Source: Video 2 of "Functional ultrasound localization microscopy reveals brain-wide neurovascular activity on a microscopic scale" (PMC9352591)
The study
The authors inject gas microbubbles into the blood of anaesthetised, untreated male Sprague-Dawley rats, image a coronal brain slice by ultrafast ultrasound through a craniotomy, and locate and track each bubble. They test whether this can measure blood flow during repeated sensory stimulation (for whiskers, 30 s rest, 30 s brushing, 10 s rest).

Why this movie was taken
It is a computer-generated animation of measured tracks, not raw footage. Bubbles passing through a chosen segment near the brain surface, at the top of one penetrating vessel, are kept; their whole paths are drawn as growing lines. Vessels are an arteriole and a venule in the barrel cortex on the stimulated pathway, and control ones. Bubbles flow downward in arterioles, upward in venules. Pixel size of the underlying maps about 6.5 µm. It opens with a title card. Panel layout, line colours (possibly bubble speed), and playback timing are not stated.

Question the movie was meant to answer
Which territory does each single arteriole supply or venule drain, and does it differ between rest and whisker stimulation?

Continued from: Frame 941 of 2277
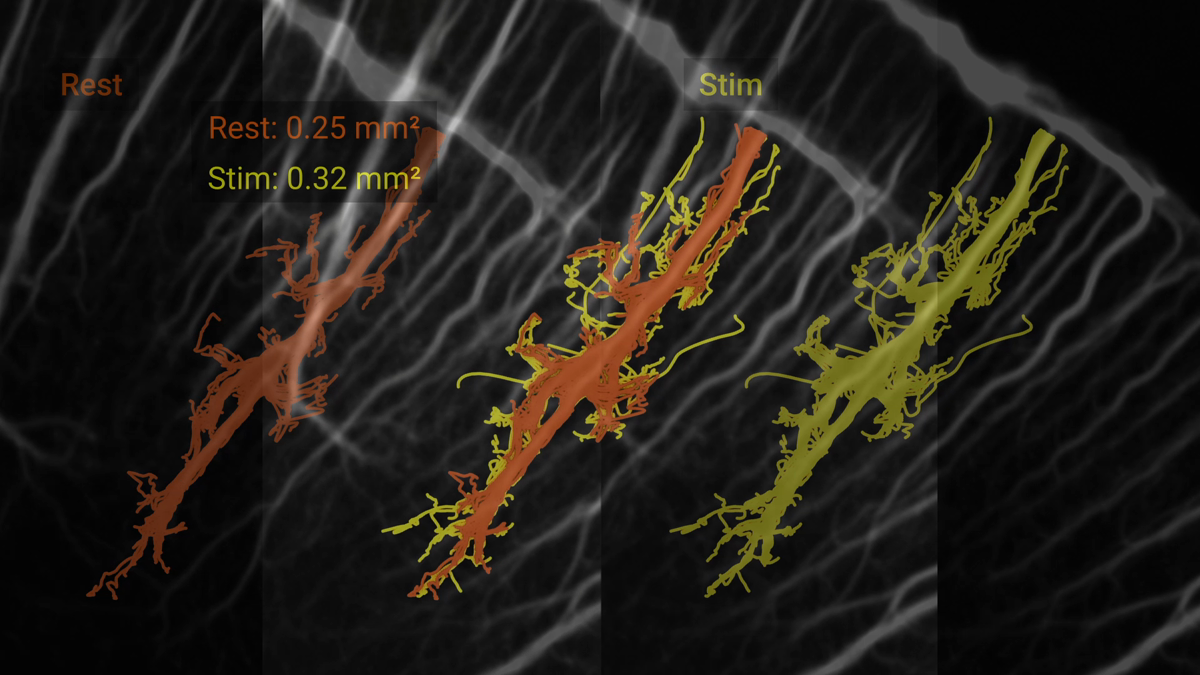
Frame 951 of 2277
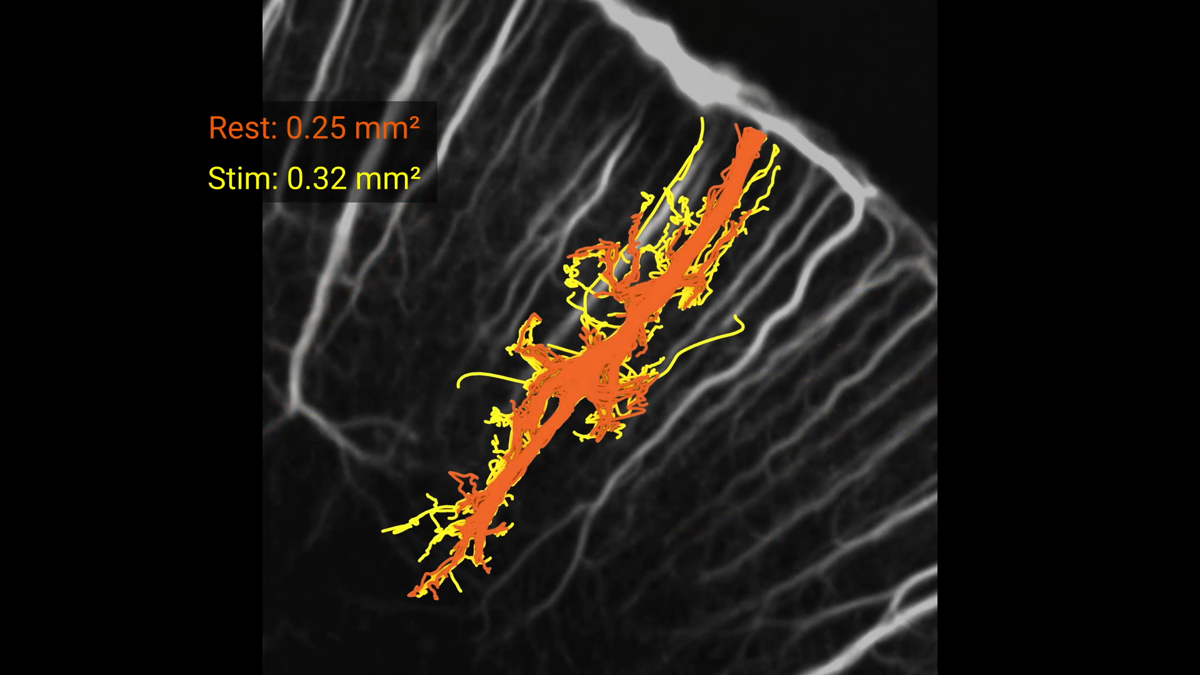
The arteriole's supply did not change here: the superimposed territories stay fixed, with no path added in either state. What becomes clearer is how they sit among their neighbours. Both form a narrow column along the trunk's axis, and most of the stimulated gain stays close to it rather than filling the neighbours' ground, as expected if each trunk mainly serves its own strip of cortex. From other work, penetrating arterioles are bottlenecks, because neighbours poorly replace a blocked one.

The dark gaps between trunks are not unperfused; their capillaries are probably too slow, too fine or too rarely visited by bubbles to map.

Alongside the upper trunk, on the side opposite the long ascending path I already doubted, other stimulated paths also run parallel toward the surface. Some may be recurrent branches, but adjacent vessels could contribute, so part of the 28% gain may not be this arteriole's supply.

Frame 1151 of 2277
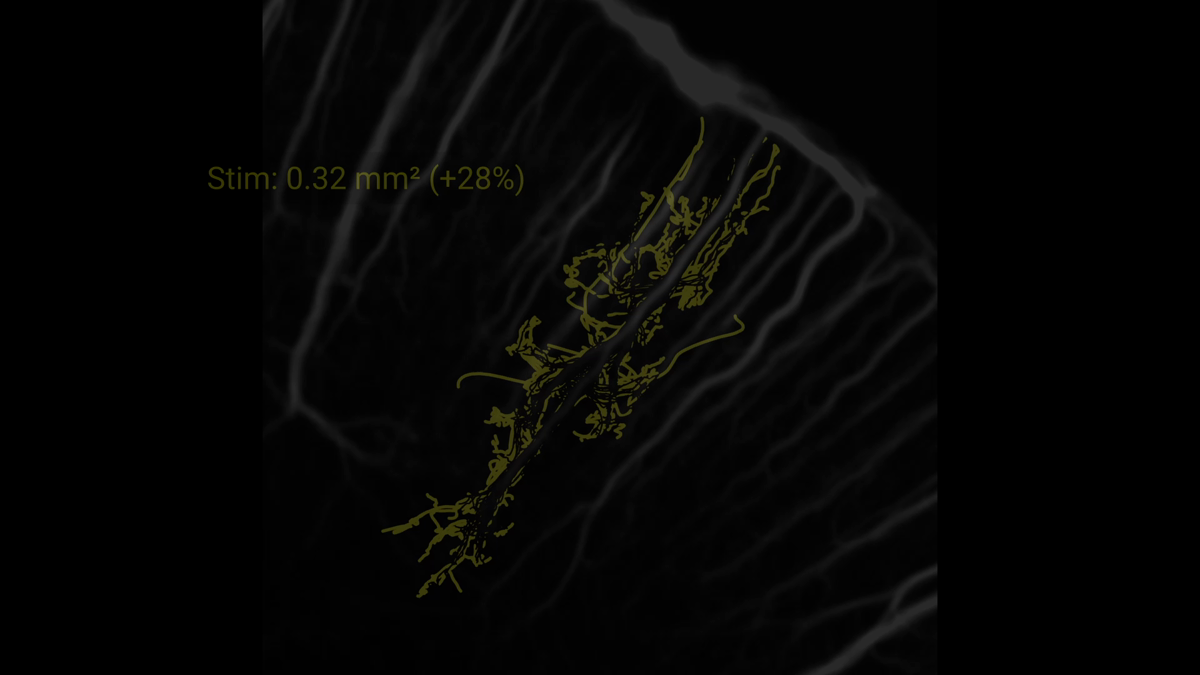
The arteriole's supply did not change, but removing the resting paths, and whatever they covered, isolates what stimulation added. Almost nothing remains along the trunk's core, so both states share this main conduit, while the additions lie in side branches from upper cortex to the deep twigs. This still fits raised inflow, probably from arteriolar dilation, delivering more bubbles into branches of an existing tree.

Many remnants around the fork and deep limbs are short slivers between resting paths, so the gain is partly infill of tissue already reached at rest. My description of it as mainly a lateral fringe was therefore incomplete. Infill could reflect additional small vessels receiving bubbles, or just denser sampling and slight position errors within the same ones.

The +28% is a net difference between total areas, so these remnants need not add up to exactly 0.07 mm². The final dimming is a scene fade, not a fall in perfusion.

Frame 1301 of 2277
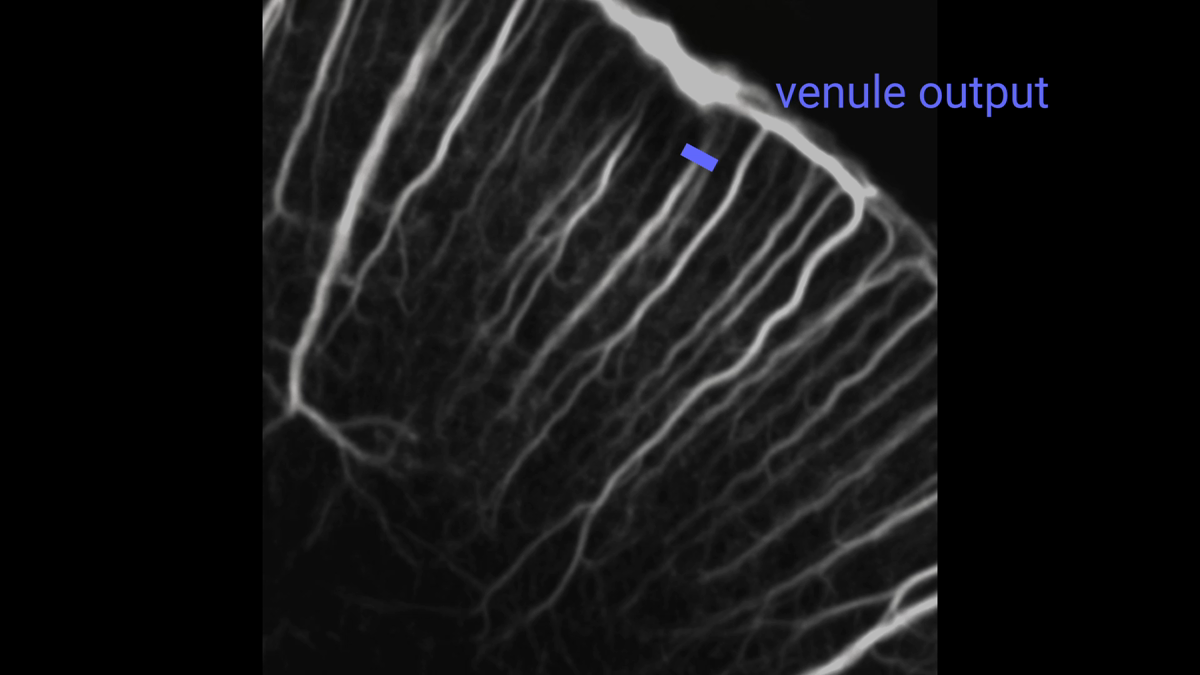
The map now turns from supply to drainage: the arteriole's segment is shown once more, then replaced by a segment on the vessel beside it, labelled as a venule's output. The bubbles to be selected are therefore those leaving the cortex. No bubble path is drawn yet, so neither the upward flow nor any response to whisker brushing can be seen, and the brightness shifts are display changes.

The marked trunk is the one that the two ascending stimulated bubbles climbed. The label therefore confirms that those paths ended in a venous route, whether a bubble crossed from arteriole to venule or two tracks were wrongly joined, and that their ascending parts should not count as arteriolar supply.

Arteriole and venule stand side by side, so blood from one could reach the other through the capillary bed between them. Venules have little contractile muscle, so any stimulated change here would probably be passed on from upstream. A fainter vessel runs close beside the marked trunk, so the selection could include both.

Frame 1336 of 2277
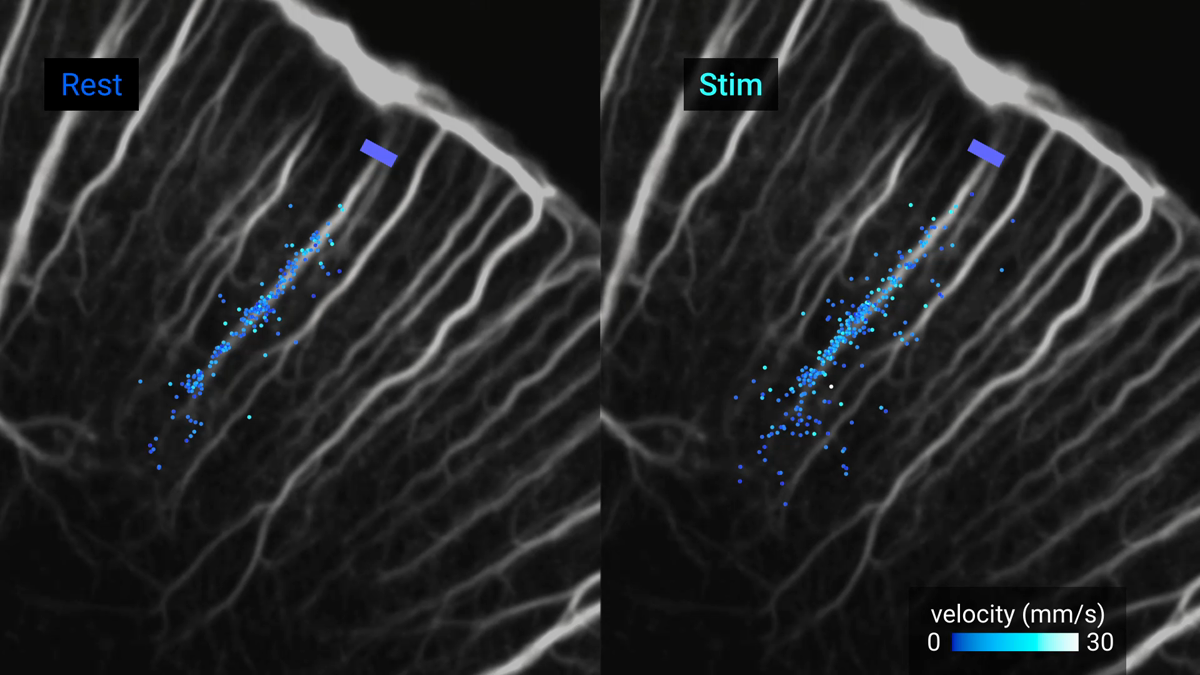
The venule works as a collector: bubbles that will leave through the marked segment now lie scattered in the tissue below it and crowd into a single trunk, the reverse of the arteriole's arrangement. They stop short of the segment, as expected if all are still climbing, though one moment cannot show direction. Most fall in the lower to middle part of the speed key, slower than the arteriole's trunk bubbles. That fits drainage into vessels with greater total cross-section.

During whisker stimulation more bubbles are present, spread wider and somewhat deeper, with slightly more fast ones in the trunk. Raised arteriolar inflow, passed through the capillaries, would do this without the venule dilating, but a longer observation time would also add bubbles.

Some bubbles, more in the stimulated state, sit on or near the adjacent trunk. They could be crossing from arteriole to venule, draining overlapping small vessels, or wrongly linked, so they are weak evidence for a wider drained territory.

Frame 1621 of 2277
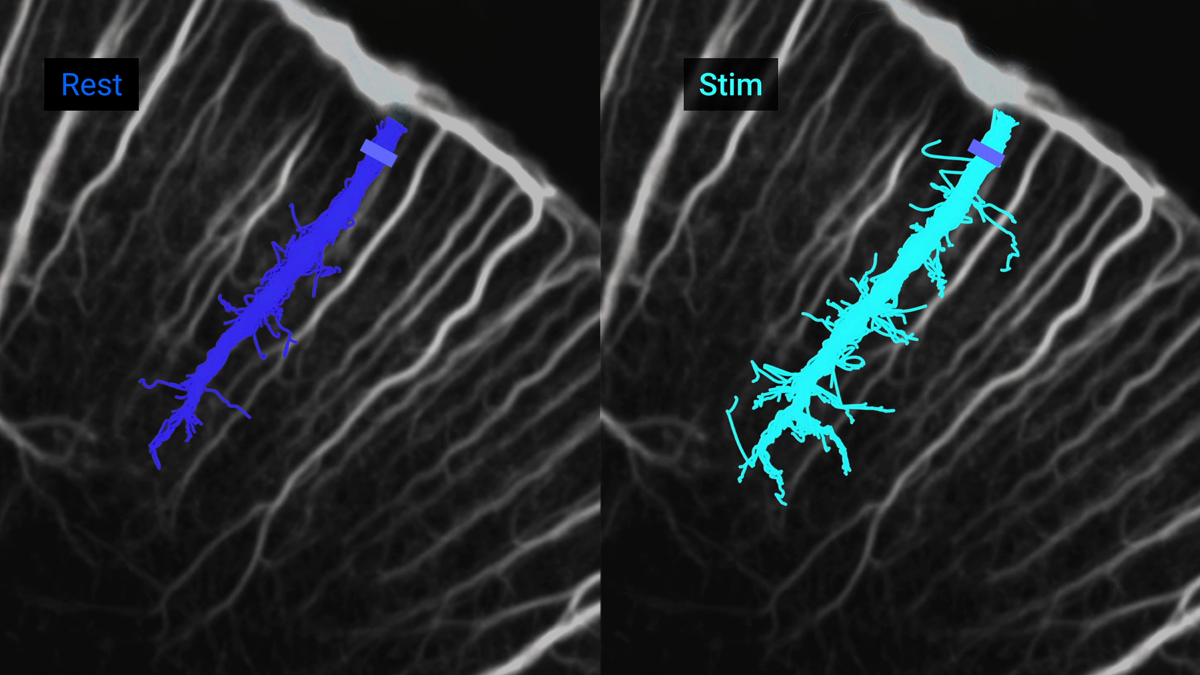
The venule is draining cortex in both states: bubbles climb from the deep limbs and side tributaries, converge on one trunk, pass the marked segment and turn along the pial vessel, confirming the upward direction. Because the arteriole also met this bright pial band, the band probably contains an overlapping artery and vein. The drained outline is set early and the trunk fills later, reversing the arteriole's order.

Flow quickens from deep twigs to upper trunk as tributaries join. During whisker stimulation the trunk's speed shading is lighter, probably because dilated arterioles upstream pass on more blood; unlike track number, speed should not rise simply with longer observation. Stimulated tributaries are also denser, with better-developed deep limbs and more shallow side paths.

Some additions are doubtful: one starts beyond the neighbouring trunk, and a late hook near the segment leads away from the venule. The final flat tone no longer shows speed, and the pial exit has been dropped.

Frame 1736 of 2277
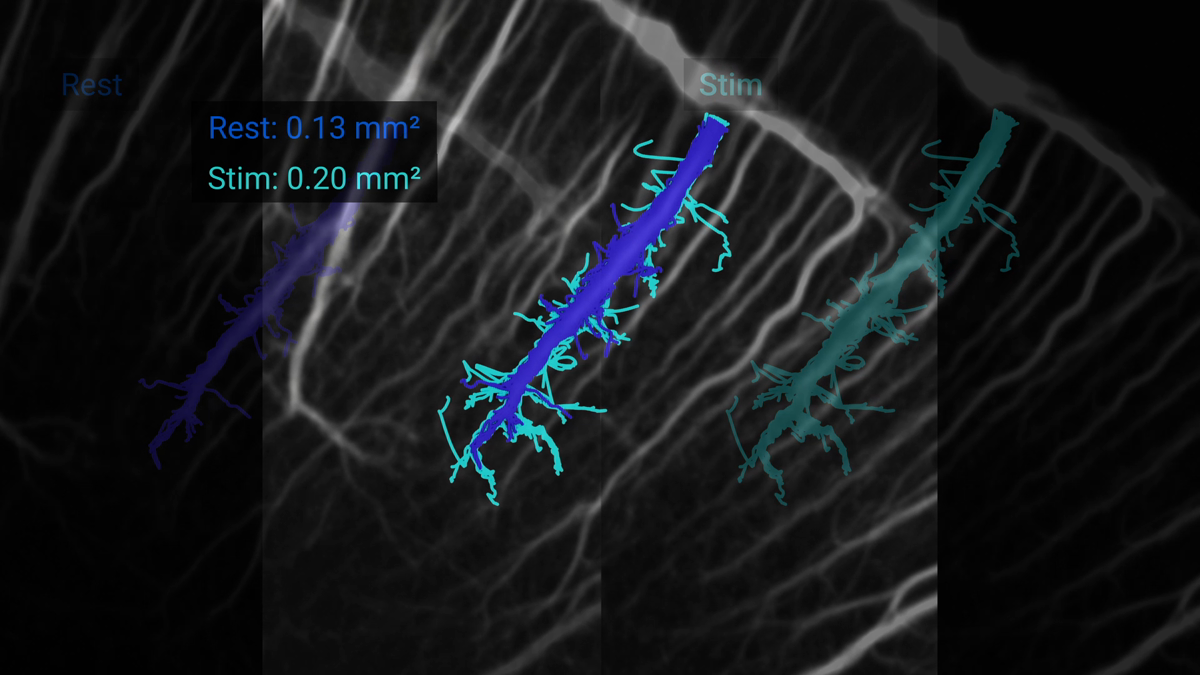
The venule's drainage did not change over this interval: no path grows, and the two states are being superimposed with their areas, 0.13 mm² at rest and 0.20 mm² during whisker stimulation. That is a gain of about 54%, but the absolute gain, 0.07 mm², matches the arteriole's; the percentage is larger because the resting venous territory is only about half the arterial one.

Both states share the trunk. Stimulation adds mainly deep limbs and side tributaries, with a few paths near the surface, as expected if raised arteriolar inflow passes through the capillaries and delivers more bubbles to existing tributaries.

At least one resting side path at mid-depth has no stimulated counterpart. Since that tributary is unlikely to have stopped draining, chance sampling by rare bubbles probably shapes both outlines. The stimulated area also includes the doubtful hook and the path reaching the neighbouring trunk, so 54% is not a rise in flow.

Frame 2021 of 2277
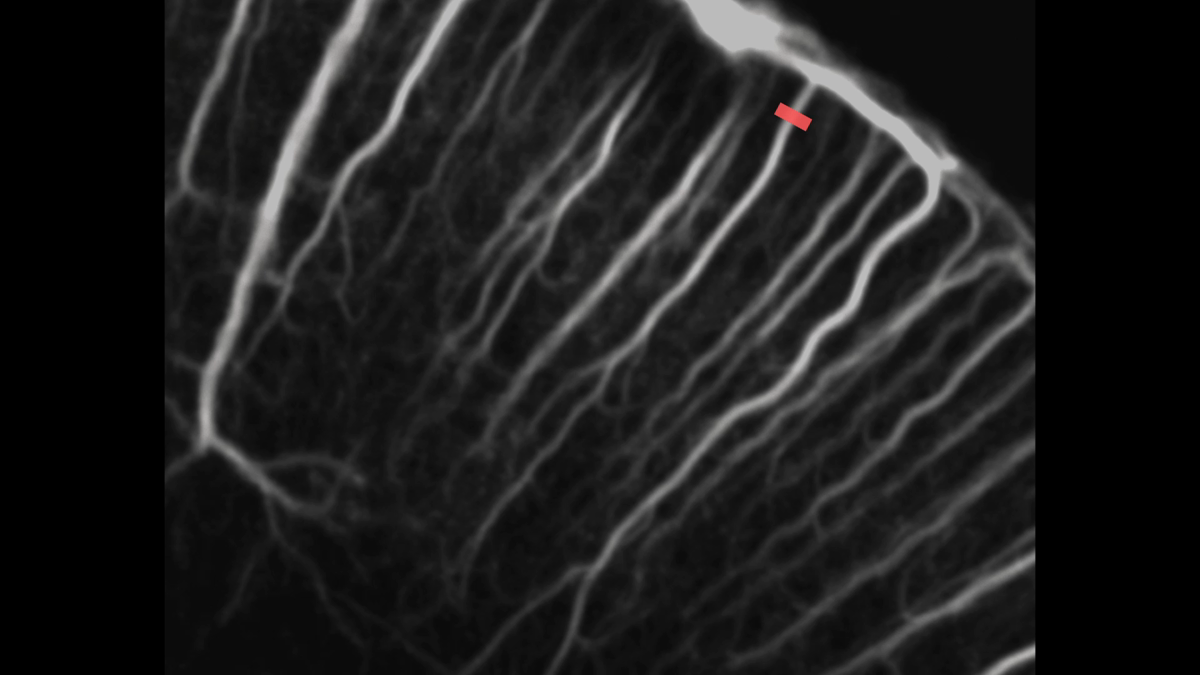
The venule's drainage did not change. With the resting paths and whatever they covered removed, the trunk's core empties, so both states share this outlet. The largest stimulated additions are whole deep limbs and clusters of tributaries in the lower half, with a few longer paths near the surface. This still fits more arteriolar inflow returning through existing small vessels, though +54% remains a gain in sampled area. The thin, broken edging along the upper trunk is probably denser sampling or position error near the vessel wall, and does not establish venous dilation.

The same cortex then returns, enlarged, with a segment selected on the trunk right beside the venule. Its direct link to the pial band and its mid-depth fork identify the arteriole mapped first, although the segment now sits much closer to the surface, about 0.15 mm below the bend instead of about 0.45 mm. If bubbles were selected again here, shallow side branches missed before could be included. Supply and drainage stand side by side, so overlapping side paths would be plausible capillary exchange ground. No bubbles are drawn yet, so neither flow direction nor any stimulated response can be read.

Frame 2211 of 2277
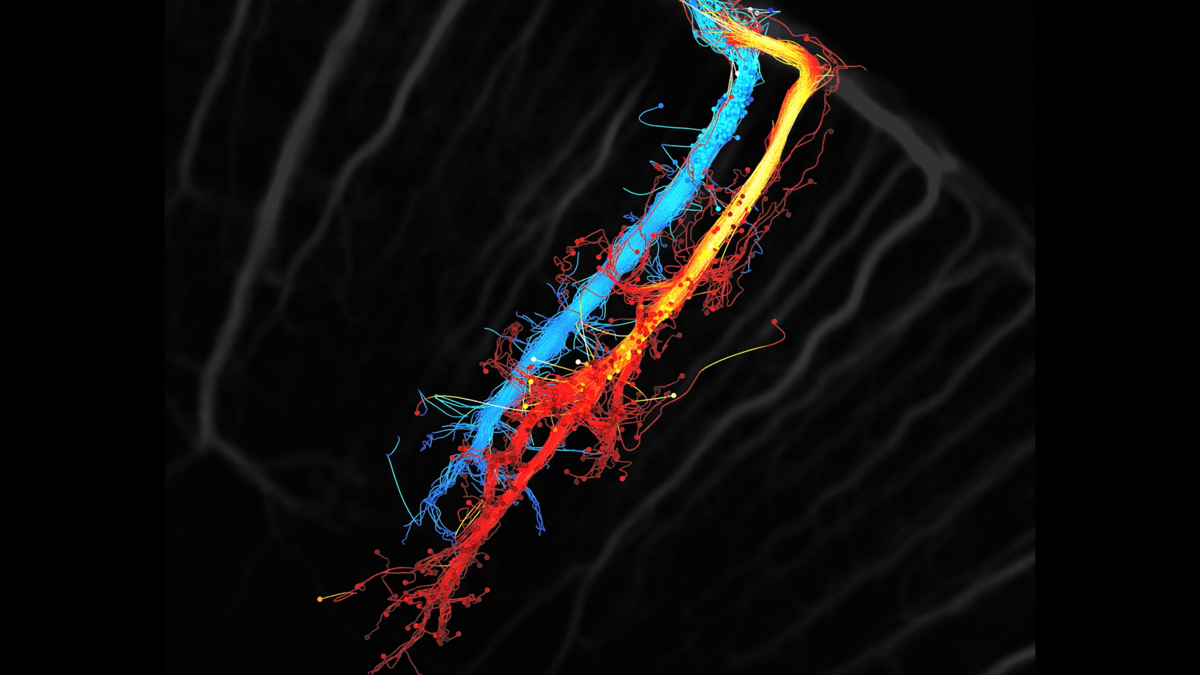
The arteriole and its neighbouring venule are now shown together as the supply and drainage sides of one strip of cortex. The newly drawn paths repeat the first arteriole's mid-depth fork and deep limbs, confirming its identity, and the venule's paths are then added beside it. Their side branches interlace most between the trunks at and above the fork, the likeliest ground for capillary exchange. Most paths still end in the tissue, so arteriole-to-venule transit is inferred rather than tracked bubble by bubble.

The match is incomplete: arteriolar twigs run clearly deeper than the venous tributaries, so deep blood probably also drains through other venules, including some outside the slice.

Both sets are the stimulated ones, although no label says so: the arteriolar paths coincide with the earlier stimulated map far better than with the resting one, and the venule carries the hook and deep limbs seen only during brushing. The wider selection suggested by the shallower segment has added no obvious paths. One ascending path, drawn with the arteriole, runs up the venule's trunk, past its selected segment and into the pial vessel, while the slower one stops near the segment. With only one state drawn, rest and stimulation cannot be compared here.

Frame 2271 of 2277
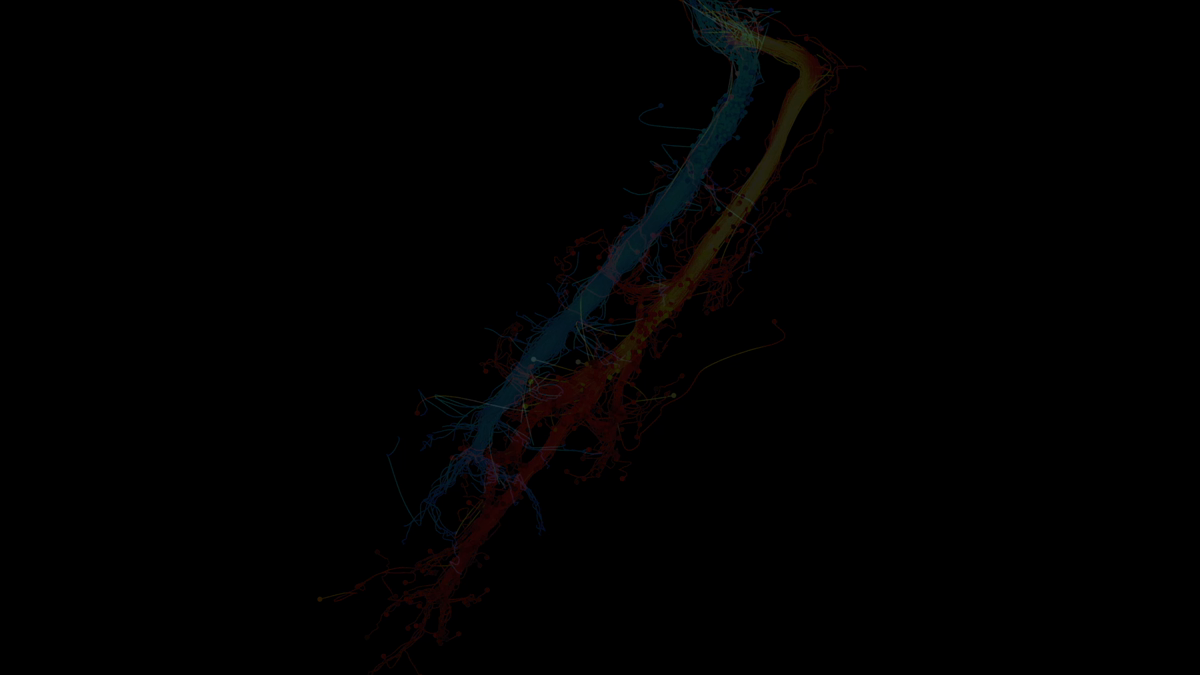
The arteriole and venule did not change here: every path and endpoint holds its place while the neighbouring vessels are removed and the scene fades out, so the darkening is not a loss of flow.

The final pairing shows one narrow strip of cortex with a fast arteriolar trunk that slows abruptly around its fork, beside a venule gathering many short tributaries. Arteriolar twigs also cross to the far side of the venule, so some of the interlacing I called likely exchange ground may only be vessels passing in front of or behind each other within the slice.

Taken together, whisker stimulation enlarged the sampled territory of both vessels, by 28% and 54%, around shared trunks. Raised arteriolar inflow into existing branches explains this best, but capillary recruitment remains unproven. I saw no control vessels in these frames, so they cannot show whether the gain is specific to the stimulated pathway.

